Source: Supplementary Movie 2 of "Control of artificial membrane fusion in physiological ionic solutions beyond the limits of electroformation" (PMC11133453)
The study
The authors make freestanding lipid bilayer structures in microwells on a silicon chip, without cells or fusion proteins. Dried lipid patterned in the wells is rehydrated in a microfluidic channel under an AC electric field (electroformation), with or without added hydraulic pressure.

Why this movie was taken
It films the early stage of rehydration with both an AC field (1 kHz) and hydraulic pressure (1.76 kPa); a companion movie uses the field without pressure. The lipid is most likely DOPC with 1 mol% Rhod-PE, so red marks lipid membrane, and the solution most likely 10 mM sucrose; neither is stated for this file. It is time-lapse confocal fluorescence in the X-Y plane, covering 1800 s from the start of rehydration. Only material in or near the focal plane is seen. No clock or scale bar is visible in the first and last frames. A grey-blue vertical bar at the left is unexplained, and appears to be a graphic, not sample.

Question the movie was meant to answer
How does patterned dried lipid behave over time when rehydrated under an electric field and hydraulic pressure together?

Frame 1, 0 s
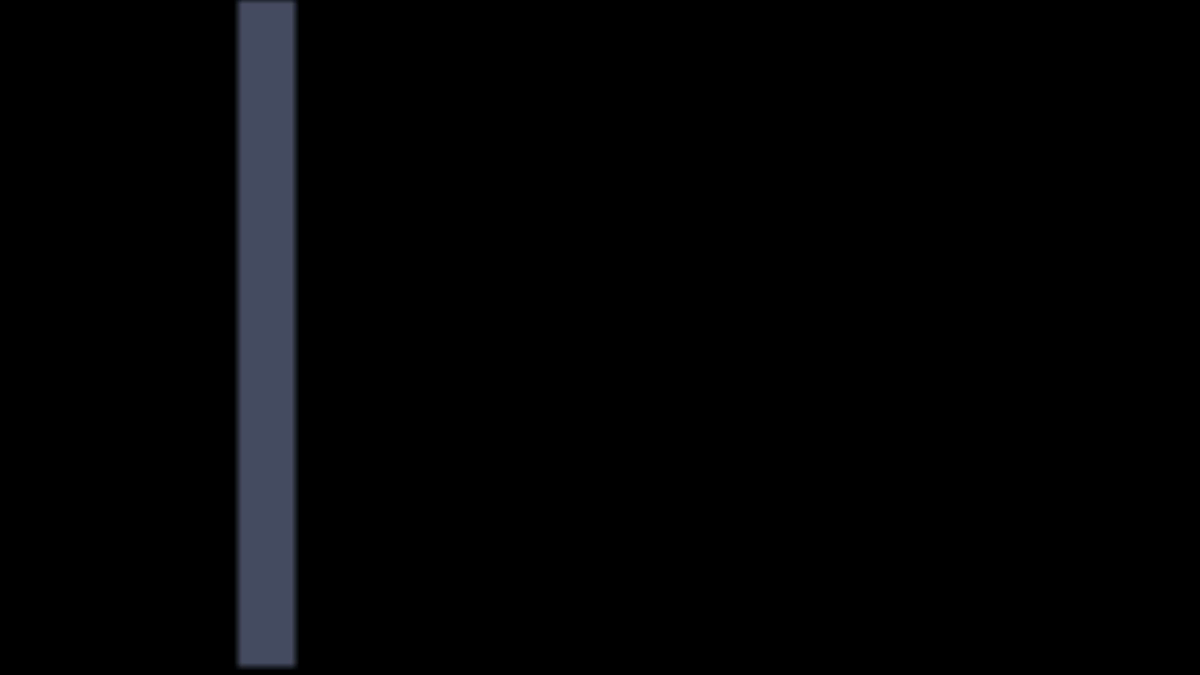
The system is a cell-free membrane: phospholipid, most likely DOPC with a trace of Rhod-PE, dried as patterned deposits in silicon microwells. DOPC has two unsaturated tails and is fluid at room temperature. When water reaches a dry stack of it, the headgroups hydrate, water enters between the lamellae, and the bilayers separate, bend and can close into vesicles. In other electroformation work, an AC field helps this along, probably by driving electro-osmotic flow and cyclic stress that peel bilayers off the stack and swell them. Pressure adds a second push: at 1.76 kPa it could force solution into or behind the lipid and inflate it, but a bilayer stretches only a few percent in area before rupturing, so large growth must draw lipid from the stack. The experiment asks how the deposits behave under both drives, with the field-only movie as comparison.

At the start of rehydration, no Rhod-PE signal is detectable, even in the close-up, so no membrane can be shown in the imaged plane. The simplest guess is that the lipid still lies flat in the wells, below a focal plane set to catch membrane rising later. A blank opening frame would look the same, so this darkness does not show that lipid is absent.

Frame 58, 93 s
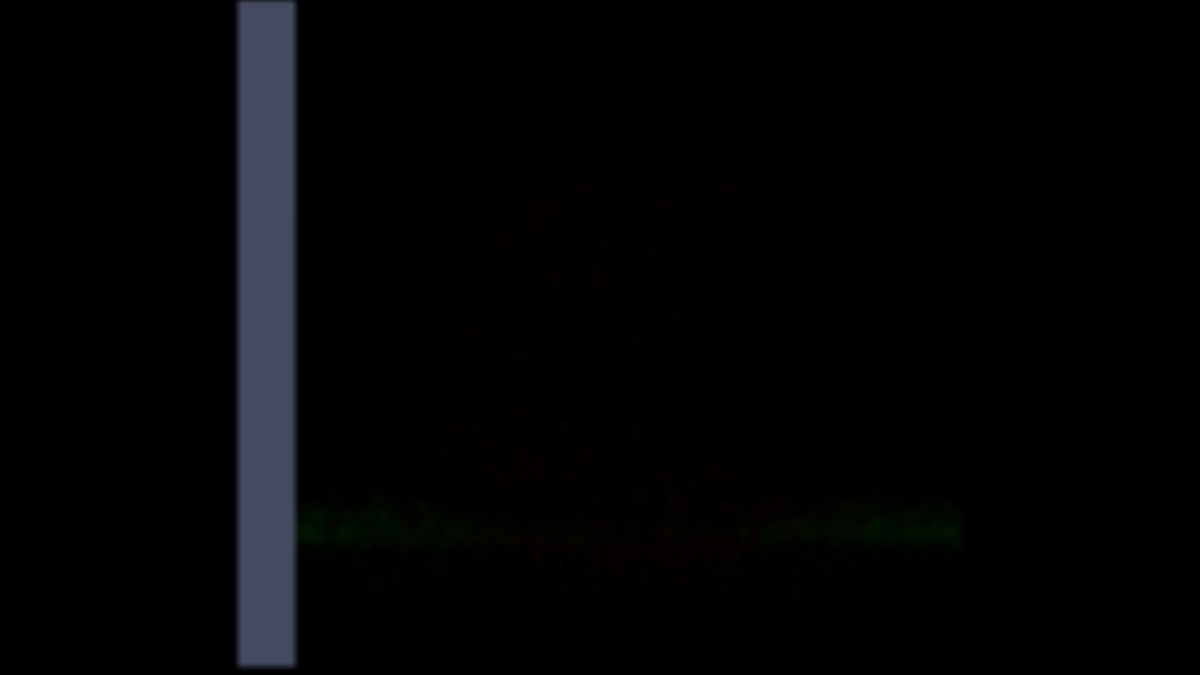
Hydrated membrane probably already stands above the deposit as a hollow dome, which implies that water has entered the stack and lifted bilayers off it. The Rhod-PE signal is very weak, but the outline is real: averaged along its length, one flank and the crown are about ten times the surrounding background, and the interior is about three times dimmer than they are. The signal is strongest at the base, where stacked lipid may still feed the dome. Its flanks look steep and its crown rather flat, and it is about as tall as wide if both axes share one scale. The AC field, the pressure or simple hydration could each have raised it, and this movie alone cannot separate them.

A second, unexplained signal forms a band on both sides and falls about fivefold beneath the dome, perhaps reflection from the chip surface interrupted at the well mouth. That layout suits a vertical section better than the stated X-Y plane. Both signals appear at full strength in a single frame, after an image area with no signal at all. The lifting of the lipid was therefore not recorded, no growth rate can be read, and the earlier darkness cannot tell lipid out of focus from nothing recorded.

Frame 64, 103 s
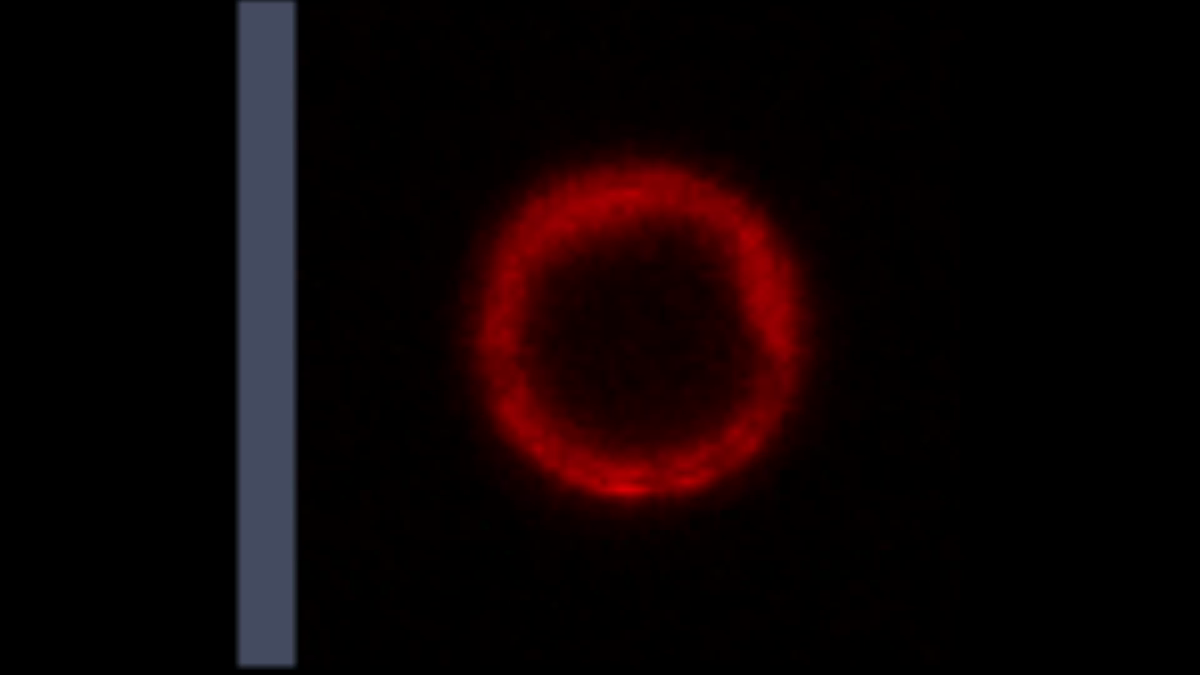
The lipid now shows as a closed annulus of strong Rhod-PE signal around a nearly dark centre, probably a cross-section through the steep wall of the dome seen just before. Its outer diameter agrees with the width of that dome within a few percent, and it lies at nearly the same lateral position, so the two are probably views of one object. The outer edge is close to a circle, as a well would impose, while the inner edge is uneven and flattened on two sides. A single bilayer, about 4-5 nm thick, would give a thin, even line; this broad, patchy band fits stacked lamellae better, though a sloping or defocused membrane would also look wide. The faint central signal could be thin lipid or out-of-focus light.

The lipid did not visibly assemble this ring: it is complete in its first exposure, as the side bands vanish. That suggests a switch from a vertical section to an X-Y section, so no growth from dome to ring is shown. New exposures come only about every 10 s, so the ring's stillness to 103 s says nothing about its stability.

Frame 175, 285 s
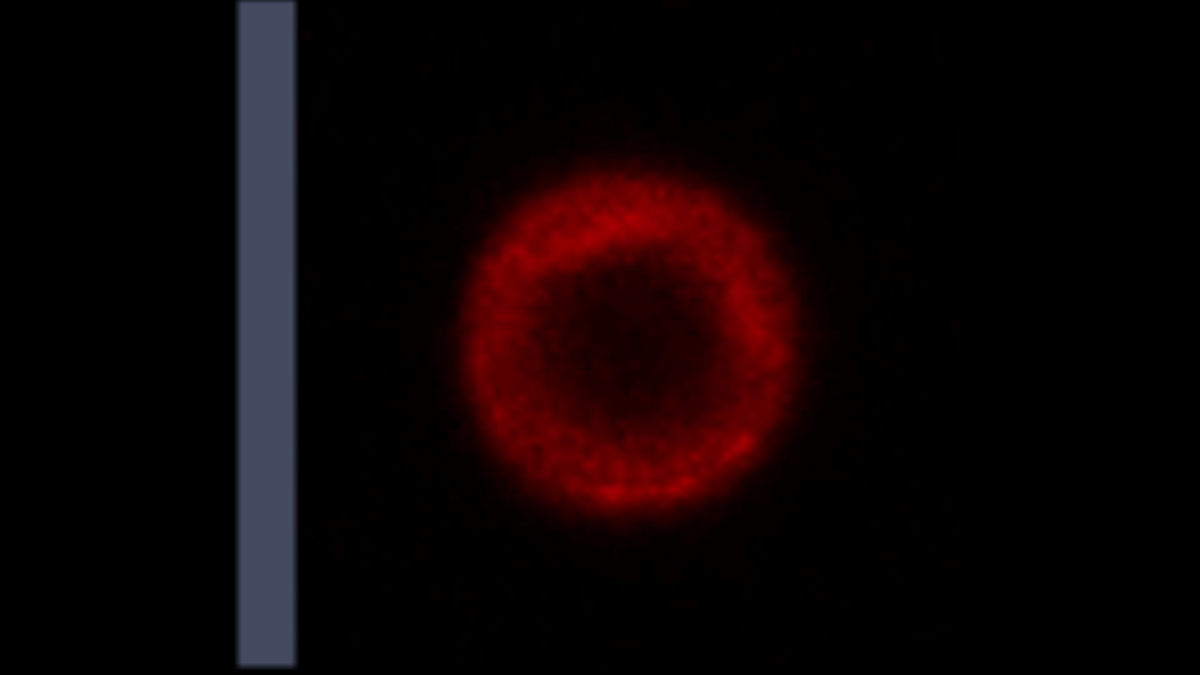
The lipid wall is probably being cut progressively where it slopes inward, so that more of the dome enters the imaged plane; swelling of the stack as water separates its lamellae remains possible. From 103 to 285 s the band widens steadily by roughly half, and the dark centre loses about a quarter of its diameter. The outer edge does not move, as a wall held at the well margin would show, whether it swells inward or is simply sectioned higher or lower.

The Rhod-PE signal becomes weaker at its peak and more even, but its total in this plane rises by about 7%. A fixed amount of lipid spread through more volume would keep the total constant, and bleaching would lower it, so extra membrane is probably coming into focus. The whole ring also shifts sideways by about 4% of its diameter, which suggests that the chip or stage is drifting, and the focus may drift with it. The gradual pace, with no rupture or budding, suits slow drift as well as progressive hydration, and neither field nor pressure can be credited from this interval.

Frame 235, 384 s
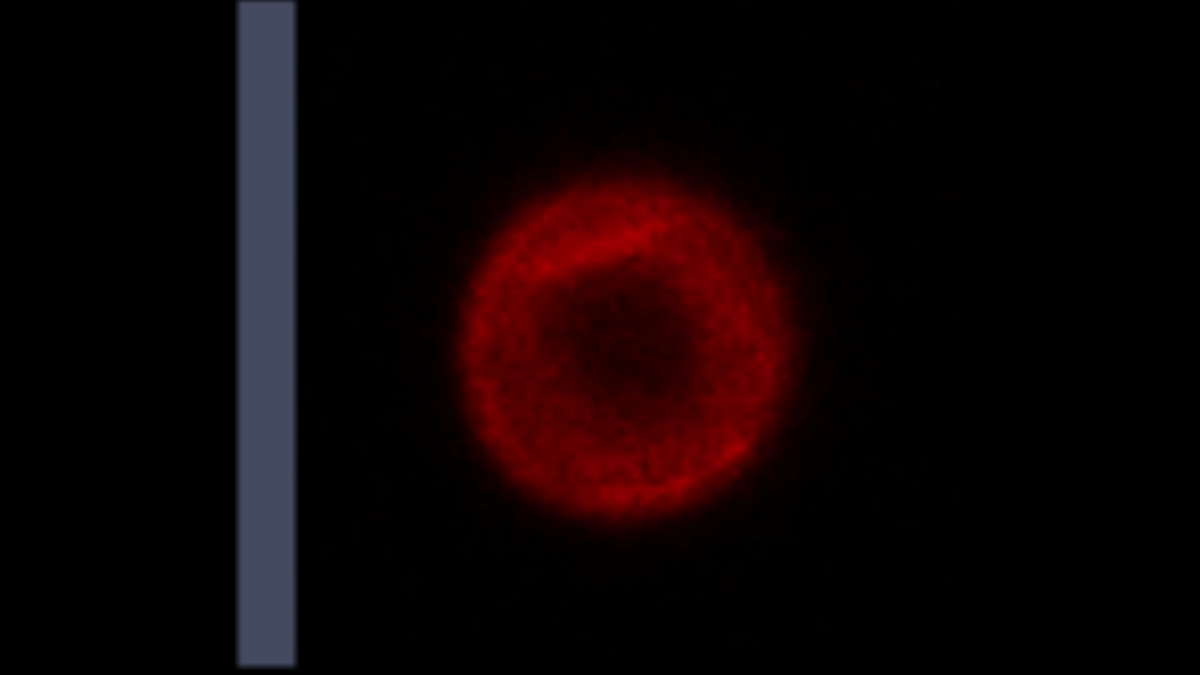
The lipid band keeps advancing toward the centre of the well, probably because the imaged plane continues to move along an inward-sloping dome, though renewed swelling could add to it. The dark centre narrows by roughly another 30%, slowly at first and fastest after about 345 s, while the outer edge stays put, so the well margin still seems to set the limit.

The Rhod-PE signal in the centre rises by about half from its low level and the inner edge becomes a soft gradient, yet the band hardly dims as it widens and its total signal rises by a further 5% or so. A stack merely diluted by water would not do that: more membrane must be reaching the imaged plane from above or below. This strengthens the sloping-membrane reading, and a gradual focal drift would give the same steady course.

The flattened inner side now carries a narrow, straight streak, perhaps a fold, the edge of a lamellar sheet, or a boundary left where two swells met. Its sharpness fluctuates, so I would not call it a new structure. No vesicle has separated.

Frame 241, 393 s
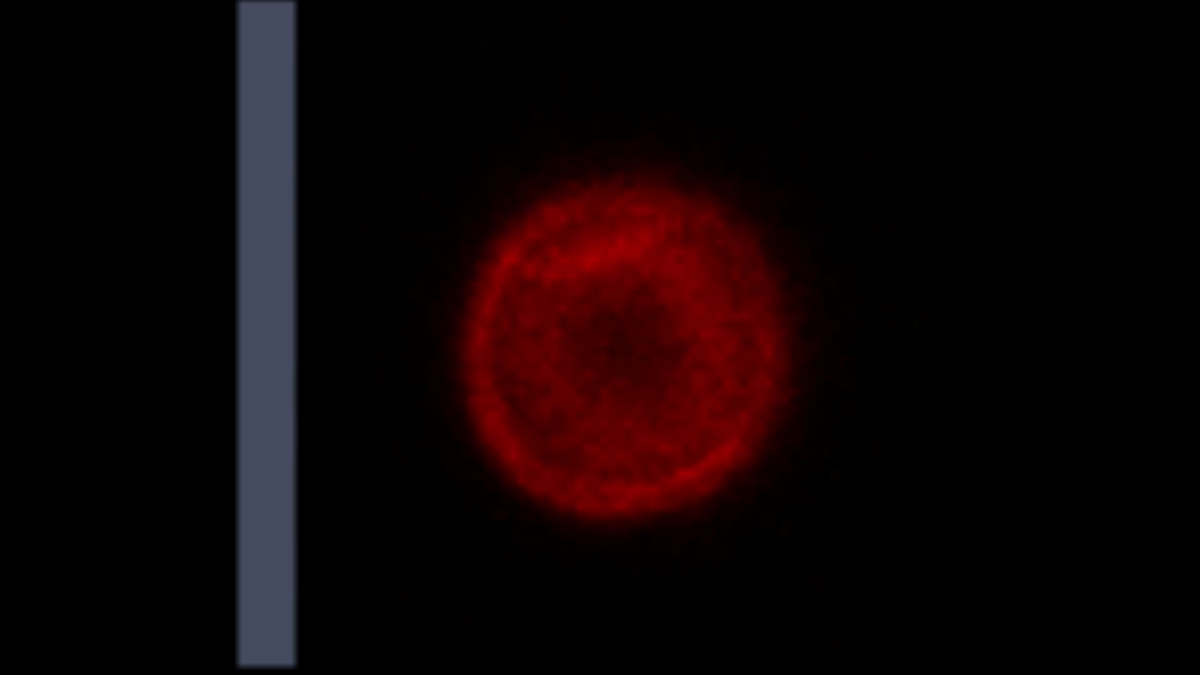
The lipid is probably unchanged but is now cut at a different height, because its pattern switches in a single exposure after minutes of slow change. Between 384 and 393 s the Rhod-PE signal separates into a narrow, bright rim and a weaker, more even interior, and the central signal rises by about half. This jump is several times larger than any earlier change between exposures. Hydration would hardly reorganise the whole circumference within about 10 s, so refocusing or a sudden vertical shift of the membrane is the likelier cause.

A steep wall cut by the imaged plane would give such a rim, with the inward-sloping upper part of a dome supplying the interior signal. The rim is clearest along the left and lower sides, where the band just inside it has dimmed, and the outer edge stays within about 2% of its position, so nothing has spread beyond the well margin. The rim is still too wide to show a single bilayer. The streak persists, blurred, in the same place, as a fold or boundary fixed in the membrane would across two heights.

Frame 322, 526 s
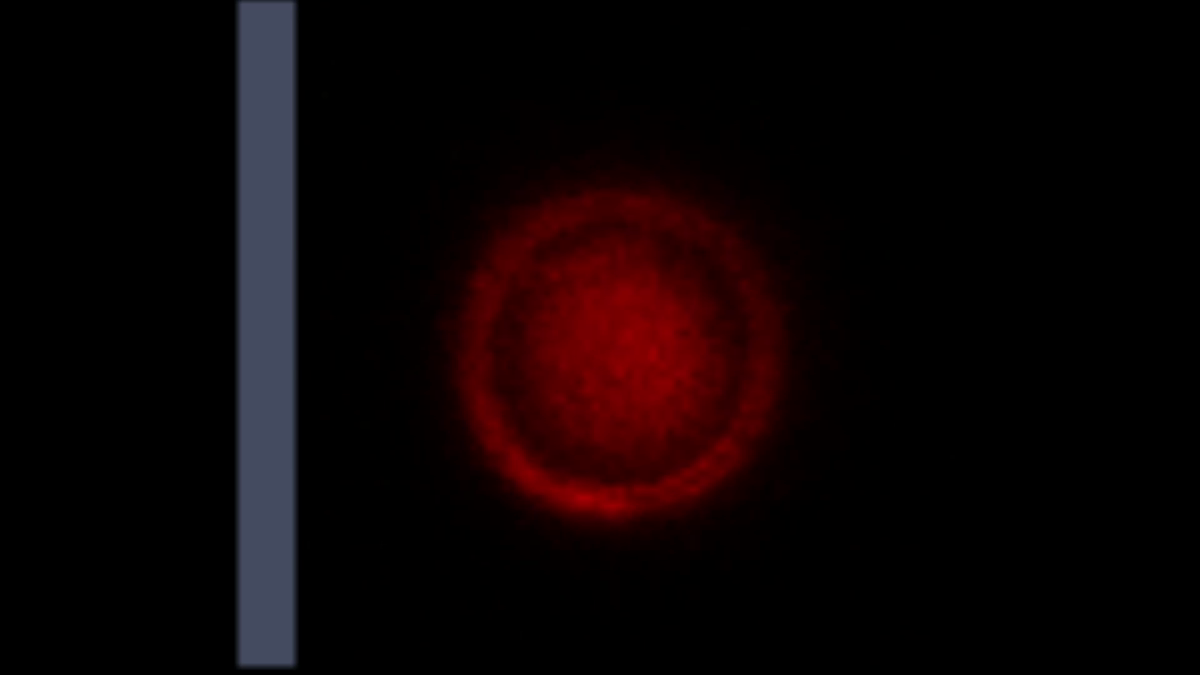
The imaged plane is probably passing near the crown of the dome, since the centre gains membrane last while a rim of lipid remains at the well margin. The Rhod-PE signal first fills the dark centre, with a jump by 403 s and then a slow rise to 515 s, while a dimmer gap opens just inside the rim. By 525 s, again in one exposure, the signal contracts to a soft central patch, the rim dims by about a sixth and the total falls by about an eighth. The slow part could be membrane movement or focal drift; the two steps are more easily refocusing.

A rising or falling plane would reach the crown after the flanks, which fits this inward order. A rim that keeps its diameter does not belong to a simple dome, whose section should shrink toward its apex. It may be blurred light from the steep wall at another height, or separate lipid attached to the margin. A bowl-like sheet being lifted through the plane could also give a patch inside a rim, and neither the direction of movement nor a role for pressure is shown.

The streak has largely faded, most simply because it left focus. No vesicle has visibly detached.

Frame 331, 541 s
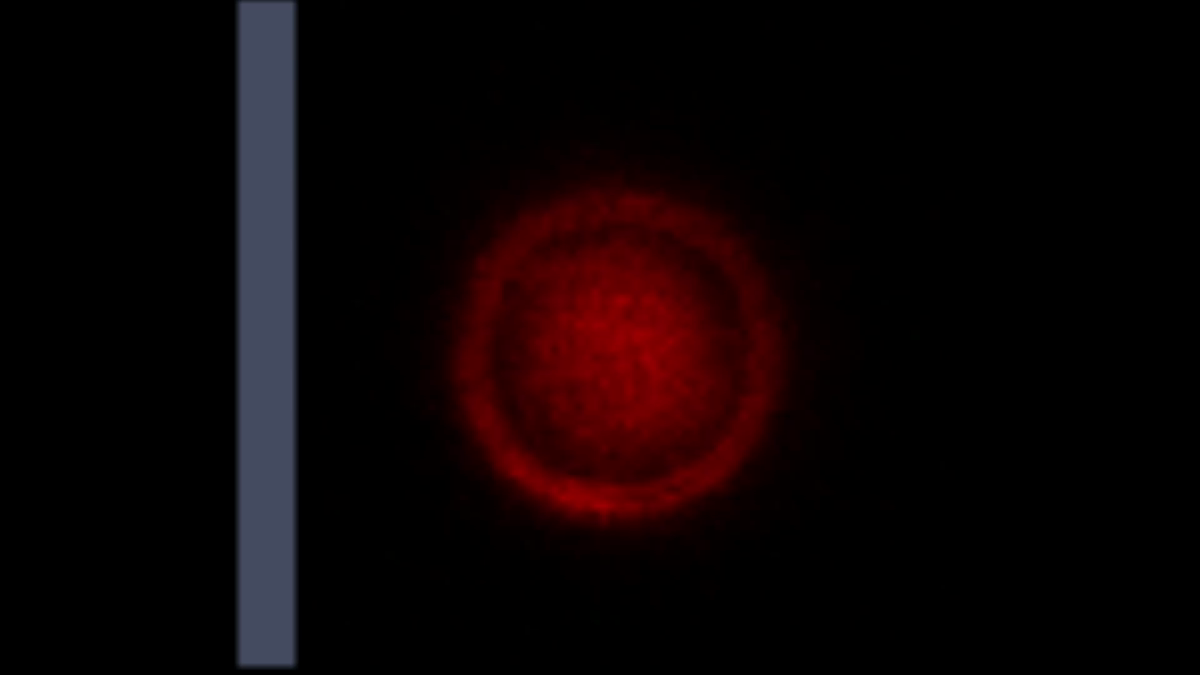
The membrane has held its arrangement, as far as this interval can show: a soft central patch of Rhod-PE signal, a dimmer gap around it, and a rim still at the well margin. Only one new exposure, at about 534 s, falls between 526 and 541 s, so this is stillness over about 10 s. Its central signal and total match the previous exposure within a few percent, so the abrupt contraction that ended by 525 s has not continued.

Any slower movement would not register in so short a time. A large rupture would probably change the pattern abruptly, and none is seen, although the diffuse patch cannot show whether the membrane is intact. A step followed by stillness is what refocusing would give, but a membrane that moved suddenly and then stopped would look the same.

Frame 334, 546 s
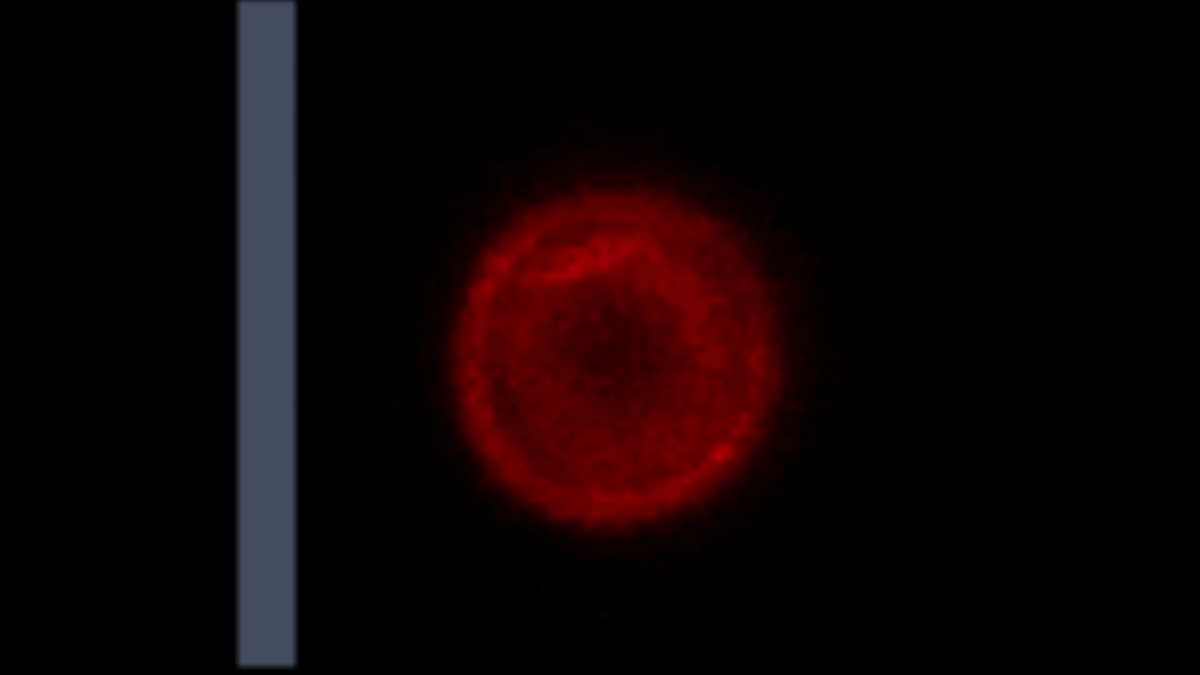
The imaged plane has probably jumped to a different height through a membrane that is itself little changed. Between consecutive exposures at about 534 and 544 s, the Rhod-PE signal reverses: the bright central patch becomes the darkest area, the gap inside the rim largely fills, and the straight streak returns on its former side. The total signal recovers by almost a fifth. This resembles the arrangement near 393 s; the frame at 546 s still shows that same exposure, so how long the new state lasts is not yet known.

Swelling lipid would be unlikely to retrace more than two minutes of change within about 10 s and restore the same fold. The rim at the well margin also changes, becoming brighter and better defined along its upper left, which favours refocusing over movement of the central membrane alone. A sudden pressure-driven displacement of the membrane remains possible, but rupture would not readily recreate the earlier pattern.

The streak therefore probably left focus rather than smoothed out, and much of the inward sequence up to 526 s may have been focal change. The lipid still looks folded or stacked, and the outer boundary remains set by the well.

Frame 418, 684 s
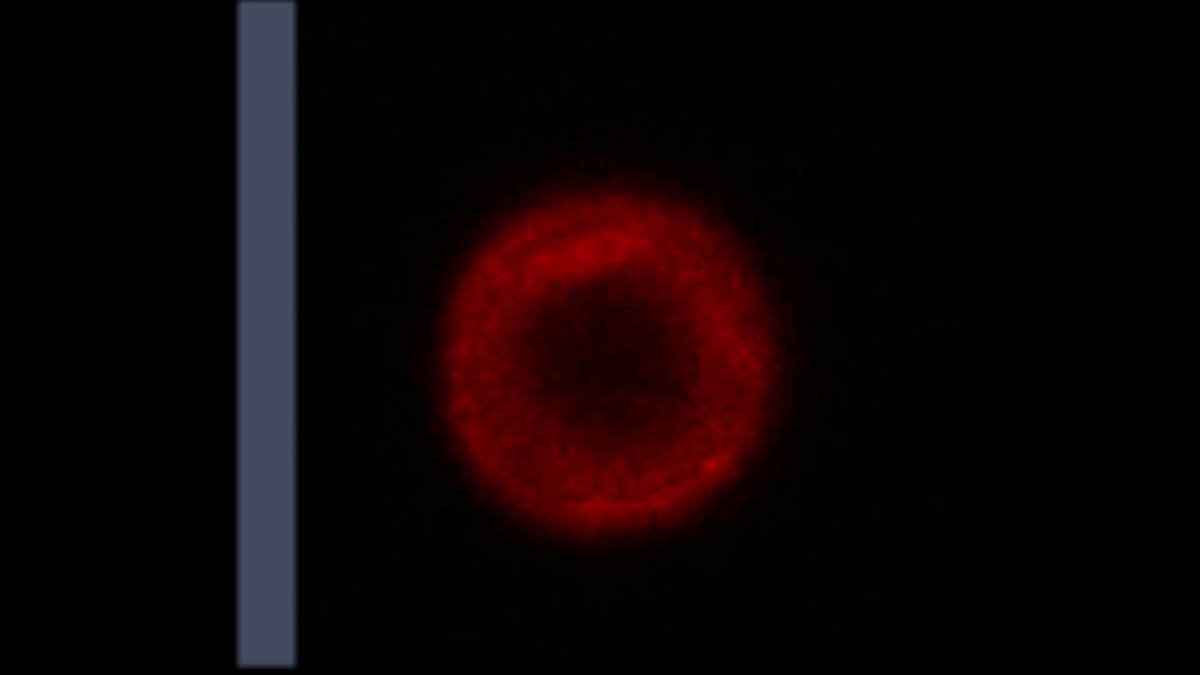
The dome is probably being cut at a series of different heights, ending farther from its crown, while its margin stays at the well wall. Rhod-PE signal fills the centre again by 564 s, with a dim gap inside a sharp rim, and the centre is dark again by 574 s. The dark area then widens mainly in steps, by 593, 633, 675 and 685 s, each within one exposure interval, with little widening between them. This leaves a broad band with the flattened side and streak kept.

A dome pushed up through a fixed plane by pressure or the field should give a patch first and then a smoothly widening ring, so the staircase speaks for repeated refocusing. Abrupt vertical movements of the membrane would look similar but would have to spare the outer edge, which hardly moves.

The sequence retraces the one before 526 s nearly backward, with the central and outer signals related in much the same way. Hydrating stacks would hardly shrink back under a steady drive, so the inward advance from 103 to 384 s was probably in large part also a change in imaged height. No rupture or detached vesicle is visible.

